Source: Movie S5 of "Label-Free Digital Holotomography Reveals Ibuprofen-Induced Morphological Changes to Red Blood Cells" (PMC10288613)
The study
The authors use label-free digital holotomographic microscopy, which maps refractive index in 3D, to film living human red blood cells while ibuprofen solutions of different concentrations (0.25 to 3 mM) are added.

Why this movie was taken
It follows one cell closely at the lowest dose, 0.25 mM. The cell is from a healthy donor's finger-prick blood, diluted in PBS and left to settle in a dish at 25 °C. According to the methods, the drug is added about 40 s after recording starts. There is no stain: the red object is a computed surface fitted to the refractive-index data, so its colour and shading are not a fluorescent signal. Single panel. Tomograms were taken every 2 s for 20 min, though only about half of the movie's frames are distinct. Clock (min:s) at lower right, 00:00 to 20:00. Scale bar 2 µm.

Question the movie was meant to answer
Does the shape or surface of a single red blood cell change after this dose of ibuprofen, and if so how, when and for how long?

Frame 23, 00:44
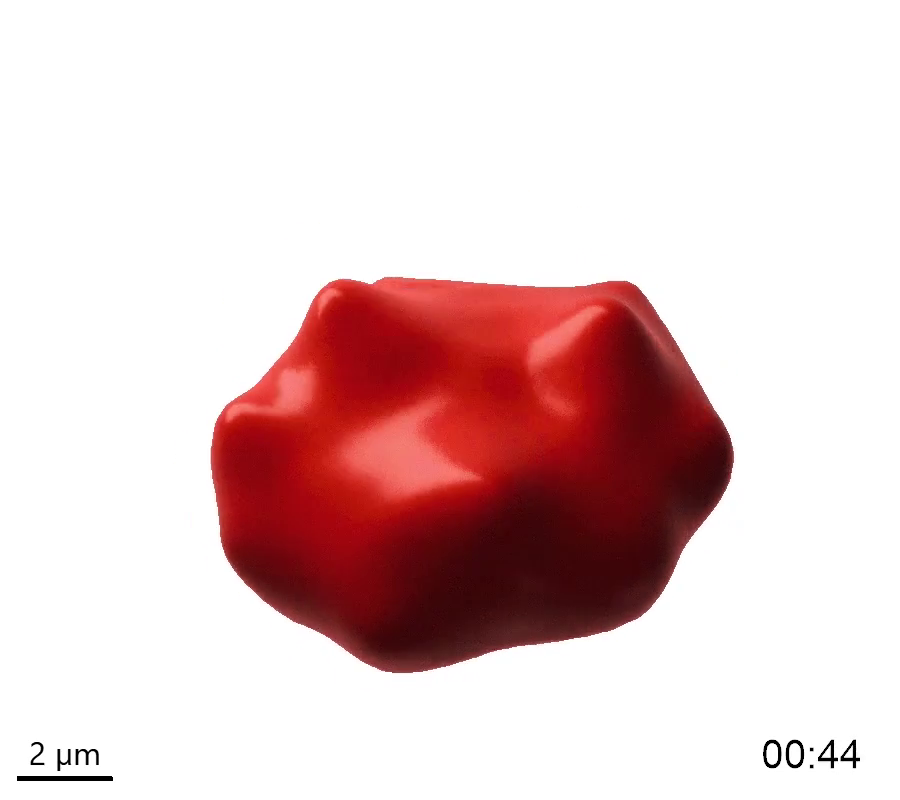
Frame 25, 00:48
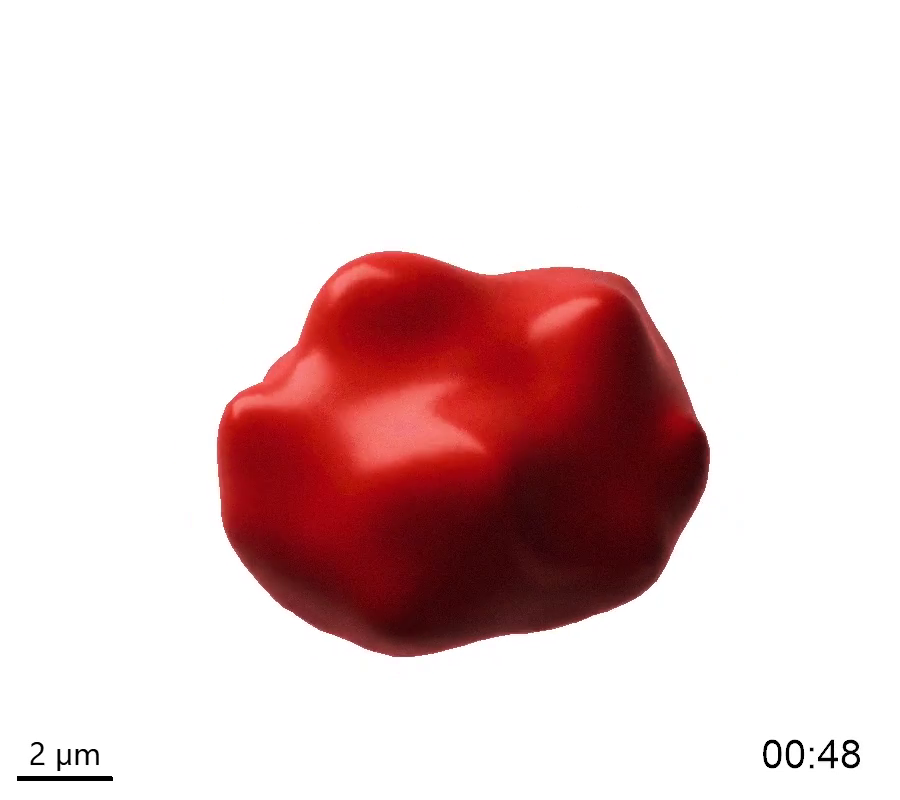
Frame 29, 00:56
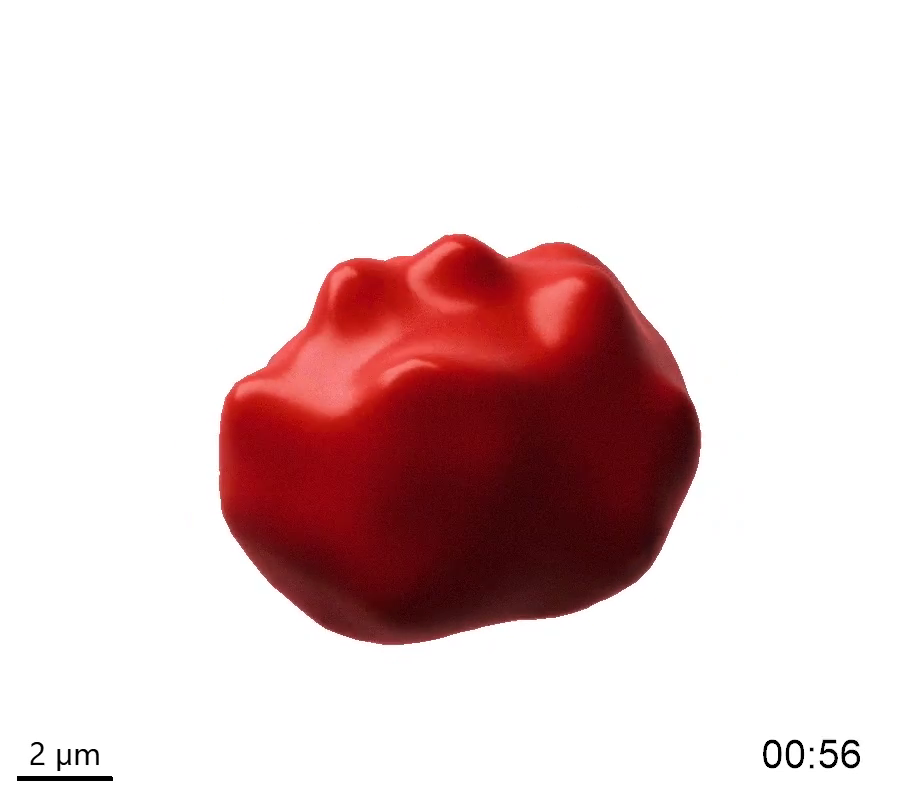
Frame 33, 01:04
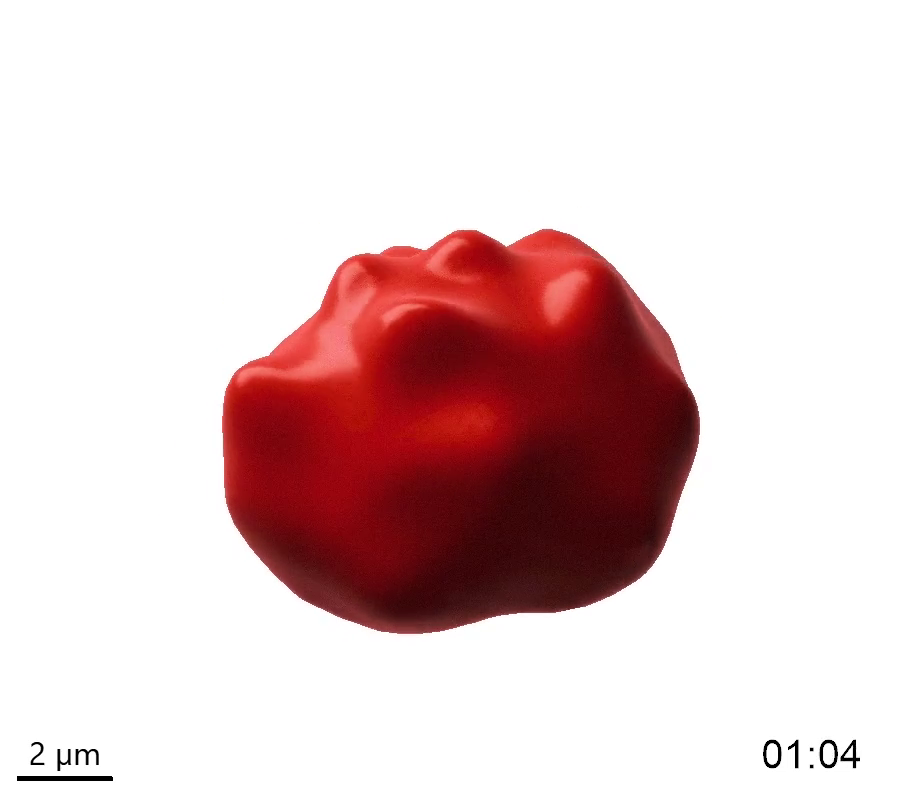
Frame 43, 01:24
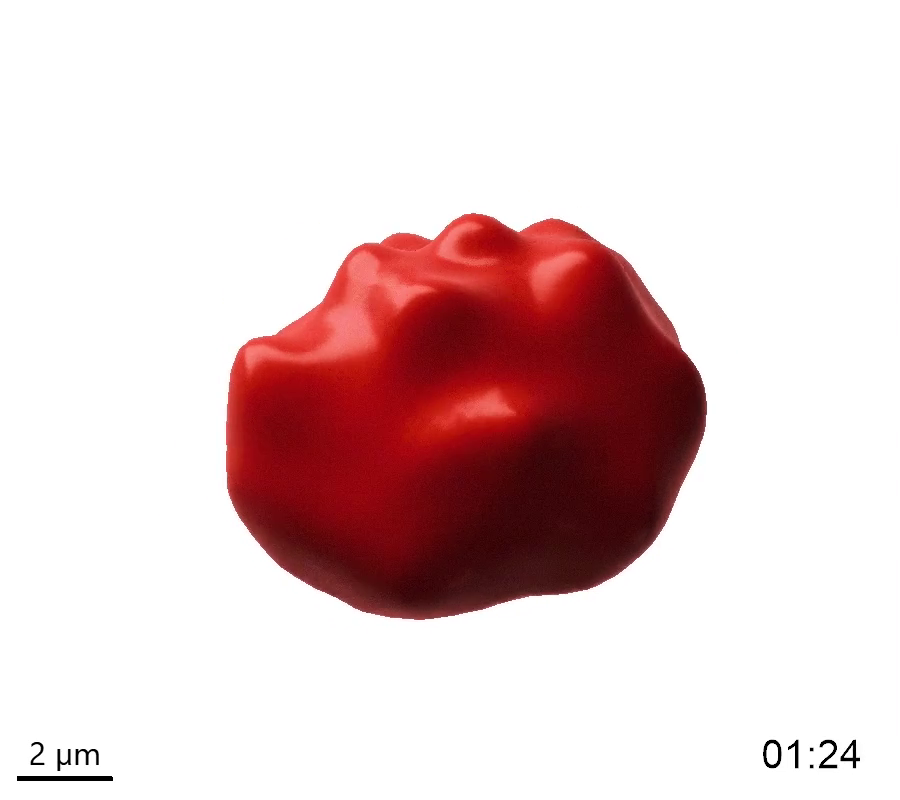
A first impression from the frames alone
Crenation takes seconds, but recovery without visible washout is delayed and then accelerates. Seen: the cell crenates in about 12 s, then changes little in size until about 03:20. It spreads slowly at first, loses its upper-face knobs between about 06:56 and 08:28, and then stops changing. Known: amphipath-induced echinocytosis can reverse when asymmetry falls. Inference: a simple exponential decay of outer-leaflet excess would be fastest at the start, so the late, rapid recovery suggests a threshold. Asymmetry may drain silently until the knobs lose stability, or an active process such as ATP-dependent lipid transport or skeletal remodelling may need time. Four of the ten complete cells in the companion field recording still carry knobs at 20:00, so the delay seems to be cell-specific and not set only by dilution.

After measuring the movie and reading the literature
Red-cell recovery after ibuprofen: delayed, mechanism untested
In two low-dose recordings, all 20 red blood cells became spiky within seconds and then regained area over minutes after a slow start, which could reflect slow dilution of the drug but does not reveal whether the cells repair themselves.

What cannot be settled comes first. No recording holds the drug constant, depletes ATP or repeats a dish, so the cause of recovery is untested.

The observation holds for the filmed cell. It crenates within about 12 s, reaches its smallest outline near 02:24, spreads slowly, then about twice as fast from 06:54 to 08:36, and stops. Knobs merge, split and vanish late. In the two low-dose fields all 20 cells start recovering slowly: 19 are clearly different from a delayed exponential and one is marginal, against a synthetic control. But actual acceleration is not general. Only 11 of 20 cells recover faster in the second half, and the field cell that is probably the filmed one keeps an even pace from above. The oblique view may exaggerate its late rush. The higher-dose fields stay mostly crenated, although some cells there regain much of their area.

So the first reader's rejection of a simple exponential survives, and a threshold is reasonable. Silent drainage and active repair are guesses. An ordinary alternative exists: 50 uL of drug was added to 250 uL of settled cells, with no stirring mentioned. If the stated dose is that of the added solution, exposure could fall up to six-fold. A diffusion model with a steep response gives recovery over minutes, but not the sharpest cells, and its inputs are assumed.

Two comparisons favour a dish effect. Half-recovery is earlier at 0.5 mM (10 cells, median 3.0 min) than at 0.25 mM (10 cells, 5.5 min), without overlap, though by only 0.2 min at the edges and with one recording each. The authors' second fields respond differently, one barely and one about two minutes late. Against a single dish clock, cells do not stop together cleanly: one 0.5 mM cell settles at 15.8 min, and half-times within a field span up to three minutes. Cells therefore probably differ in sensitivity. I found no significant predictor of this, with little power.

I put dilution with per-cell thresholds at 55%, passive leaflet movement at 30%, active repair at 10% and artefact as main cause at 5%.

The source paper already plots this cell's slow start and plateau (Figs 5B-E, S5), describes its spicules, and proposes falling drug-membrane interaction. It counts 5 of 10 cells still echinocytic at 20 min, not four. Partial reversal after drug removal is known for other agents. What remains is a caution about unmeasured mixing, not a new mechanism.

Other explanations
1. Passive movement of drug between leaflets at constant bath level, with a shape threshold: about 30%. For: gives a slow start and cell-to-cell spread; residual knobs may be the new equilibrium. Against: faster recovery at the higher dose (20 cells, but one recording per dose); uneven delivery in Fig S4. Not excluded.
2. ATP-dependent lipid transport or skeletal remodelling: about 10%. For: minutes-long recovery. No measurement here tests it for or against; a dish effect could mask it.
3. View, rendering or splice artefact as the main cause: about 5%. Against: 20/20 raw top-view cells recover slowly at first and the authors' 3D area and volume do too. It may still inflate the filmed cell's late acceleration.
4. Knobs merging and vanishing one by one explain the late steps in outline (1 cell); this is compatible with 1, 2 or the preferred account.

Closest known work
Nearest is the source, PMC10288613 (opened): same cell, same curves, reversibility and a declining-interaction proposal. Left over: only the kinetic reading (slower-starting than exponential in 19/20 cells clearly) and the mixing caution. 
PMC12651043 (opened, passages): minocycline echinocytes partly revert after albumin wash; no single-cell kinetics. 
PMC3933696 (opened, passages): cites earlier work in which only a fraction of contrast-media echinocytes reverted in plasma; no time course in what I read. 
PMC11854928 (opened, passages): saponin-induced shape sequence, reversibility stated; no such recovery curve in what I read. 
PMC6474605 (abstract only): bilayer-couple model behind a shape threshold.

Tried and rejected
Rejected: exponential from the minimum (20/20 cells); delayed exponential (19/20 clearly, 1 marginal, with positive control); linear response to modelled mixing (ratio 6.52). 
Came out against my reading: general acceleration (11/20 only); clean common stop (scattered last activity); model cannot reach the sharpest cells. 
No significant predictor of half-recovery among x, y, starting area, intensity or depth of shrinkage (all p > 0.07, n=10 per field, little power). Three trends in rho of about 0.5-0.6 remain open. 
Area is an imperfect recovery measure: 0.25 and 0.5 mM cells end at 0.98-1.40 of starting area, so 'recovery' overshoots in many, and some 3 mM cells regain 0.94-1.04 while looking crenated. A check stopped before the high-dose fields; redone in a check. My first draft called all low-dose cells faster than exponential and the dishes synchronous; both are narrowed here.

